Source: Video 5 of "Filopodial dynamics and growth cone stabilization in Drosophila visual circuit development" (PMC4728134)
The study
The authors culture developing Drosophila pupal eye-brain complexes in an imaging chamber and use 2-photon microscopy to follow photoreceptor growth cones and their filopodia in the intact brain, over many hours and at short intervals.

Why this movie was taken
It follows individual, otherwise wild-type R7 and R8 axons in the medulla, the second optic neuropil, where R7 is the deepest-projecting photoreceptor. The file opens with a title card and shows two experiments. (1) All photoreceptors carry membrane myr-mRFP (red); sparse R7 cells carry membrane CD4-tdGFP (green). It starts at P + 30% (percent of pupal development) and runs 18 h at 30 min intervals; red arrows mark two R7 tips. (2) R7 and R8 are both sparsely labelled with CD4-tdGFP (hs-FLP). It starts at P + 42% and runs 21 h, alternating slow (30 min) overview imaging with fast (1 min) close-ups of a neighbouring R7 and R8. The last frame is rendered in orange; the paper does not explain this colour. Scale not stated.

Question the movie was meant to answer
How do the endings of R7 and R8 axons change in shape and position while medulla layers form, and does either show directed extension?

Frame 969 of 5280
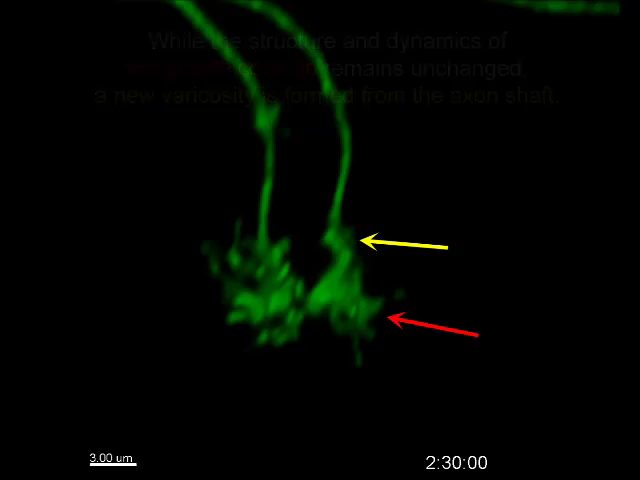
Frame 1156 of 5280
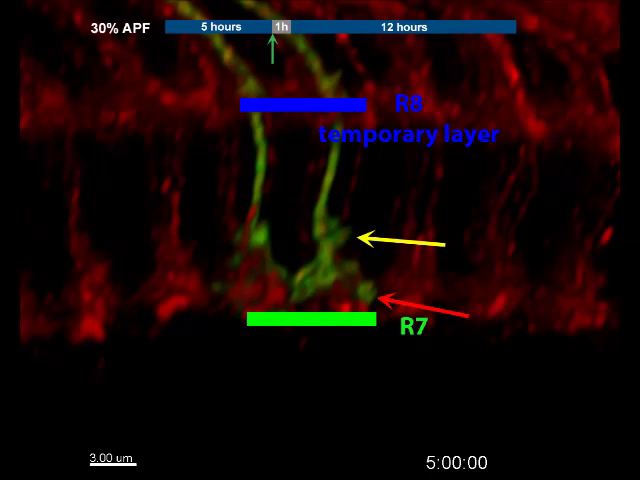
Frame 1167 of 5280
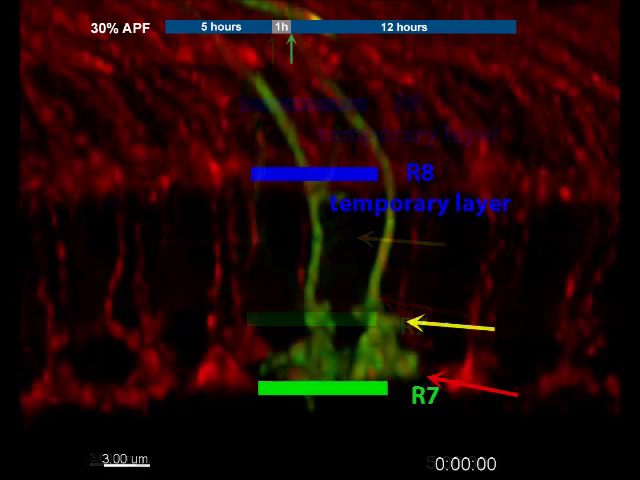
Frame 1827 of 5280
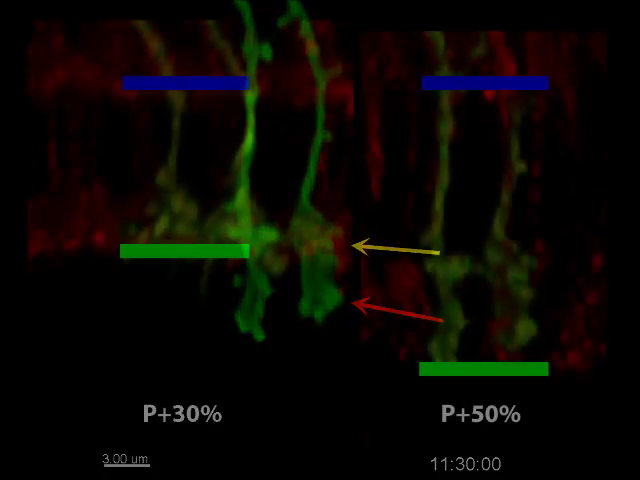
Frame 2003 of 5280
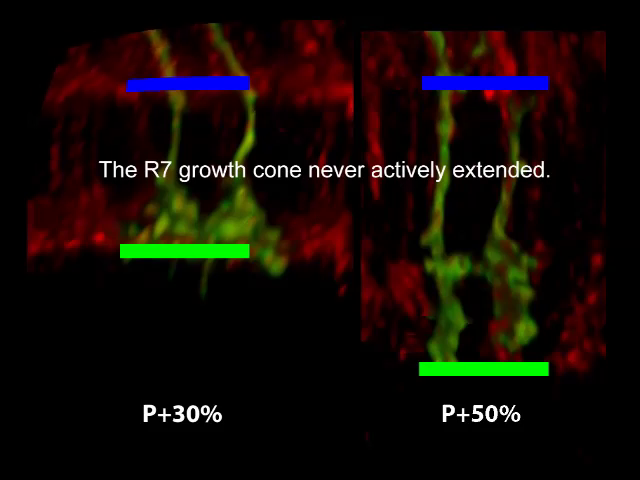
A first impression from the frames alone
R7 shafts carry a second, shallow swelling near the R8 layer, a possible natural mark for locating growth. Frames: besides the authors' varicosity near the tip, each R7 shaft shows a small bulge high up, near R8 layer depth (2.5 h, 5 h). By 7.5-11.5 h the bulges carry short side spurs. My rough estimates of the distance from bulge to deep varicosity are 8 µm at 2.5 h, 10 µm at 5 h and 12-13 µm late in the second session. The varicosity-to-tip distance stays near 4-5 µm. Inference: if the bulge is the same structure throughout, the intervening shaft lengthens while the distal ending does not, a test of passive displacement that needs no layer bars. It may also be a local site where R7 meets R8. The notes treat the shaft as featureless. The main doubt is whether one bulge persists.

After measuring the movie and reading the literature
Shaft bump is real but unproven ruler
Two fly colour-sensing nerve fibres each carry one or more small bumps and spurs near where they enter their target brain region, and the distance from bump to nerve ending grows, but the images cannot show that it is the same bump throughout, and a figure in the same paper already has an arrow at such a bump.

R7 axons end at the deepest photoreceptor layer of the medulla. While layers thicken, the authors say R7 does not extend but is carried deeper as a varicosity swells above its tip. The first reader saw a shallower bump on each shaft and proposed it as a built-in mark for where the axon lengthens.

The deciding test, following one marked spot of membrane in 3D, cannot be run here: the movie gives 2D renderings of two axons in one culture.

The bump is seen. Against a 0.7 um shaft, a bulge of at least 1.1 um lies 6-11.5 um above the varicosity in 27 of 31 scoreable frames on the left axon and 21 of 30 on the right; just below that zone, 2 of 31 and 1 of 30. In 5 of 6 scoreable axon-times it lies in or at the red R8 band; the right axon at 6 h is the exception, and 17.5 h could not be scored.

Whether it is one structure is unresolved. There are often several peaks, and the right one falls below cut-off in 9 of 30 frames. Yet a peak can be linked to another within 1 um half an hour later in 20 of 26 pairs on the left and 13 of 24 on the right. A fixed object and a favoured place would both give this.

Lengthening is real in projection but depends on the landmark. Bulge to tip grew on both axons, 14.3 to 18.4 and 15.4 to 17.4 um. Using the authors' arrows on the right axon, bulge to varicosity grew from 9.6 to 12.2 um while the arrow pair stayed at 3.2-4.4 um, much as the reader said. Using the varicosity's upper edge, the right shaft has no trend (rho 0.01), the left grows by 2 um and the ending itself grows from about 6.5 to 8.9 um. The arrows were placed by the authors and the varicosity spreads up the shaft, as the paper says, so "the ending stays constant" is not established.

My preferred reading, at 65%, is recurrent shaft activity near medulla entry. Its cause, contact with R8 and synapses are untested. If the bump follows the layer, it is no independent ruler; that is inference.

The paper is the nearest report. Figure 3-figure supplement 1a has an arrow at such a thickening at P+40%, Figure 5-figure supplement 1 shows these bumps unmarked, and Figure 2 plots R8-R7 layer growth. Left as new is only the bump-to-ending measurement. Videos 2 and 4 look similar by eye; Videos 3 and 6 cannot decide.

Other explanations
1. One persistent axon-bound structure, shaft lengthening below it, ending constant (the reader): about 20%. For: bulge to yellow arrow grows 9.6 to 12.2 um, arrow pair stays 3.2-4.4 um (right axon); left bulge to varicosity top grows 7.7 to 9.7 um. Against: arrows are placed by the authors; measured to the varicosity top the right shaft has no trend (rho 0.01) and the ending grows to 8.8-8.9 um on both axons; right bulge is below cut-off in 9 of 30 frames.
2. Projection and display: tilt, bend moving in the view, brighter late rendering: about 15% as the main cause of the trend. For: views differ between time points and sessions. Against: left-right distance fluctuations are not shared (r=0.17, p=0.37); spurs are visible on both shafts.
3. R7-R8 contact site: untestable, R8 not individually labelled here.
4. Early presynaptic site: untested; adult R7 synapses concentrate at termini (PMC3873376).

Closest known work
Nearest: the source, PMC4728134 (opened: passages and figures). Same: shaft thickening at the neuropil top, shaft filopodia in the neuropil, R8-R7 distance growth. Left as new: only the idea and measurement of bump-to-ending distance.
PMC7067798 (opened): R7 filopodia and synapses by layer M1-M6 at P+70% and adult, medulla edge as zero; no lengthening.
PMC3873376 (opened): adult R7 synapses at termini, R8 also at M0-1.
PMC5991427 (opened): review; nothing on this bump in the passages read.

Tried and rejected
My first draft said the reader's distances were not reproduced and that jumps refuted the mark. Re-measuring with the authors' arrows reproduced them, and linking nearest peaks showed the jumps were partly peak switching; both conclusions are withdrawn. I also withdraw the claim that the bump is held at one fixed layer height: it ranges from the band's lower edge to inside it. First varicosity detector failed at 4, 4.5 h and on the right at 8 h, rewritten. After 9.5 h no upward trend to the varicosity top (left rho 0.03, right -0.45, p=0.09). Automatic R8-band edge wrong at 5 h. Literature searches found no closer report.

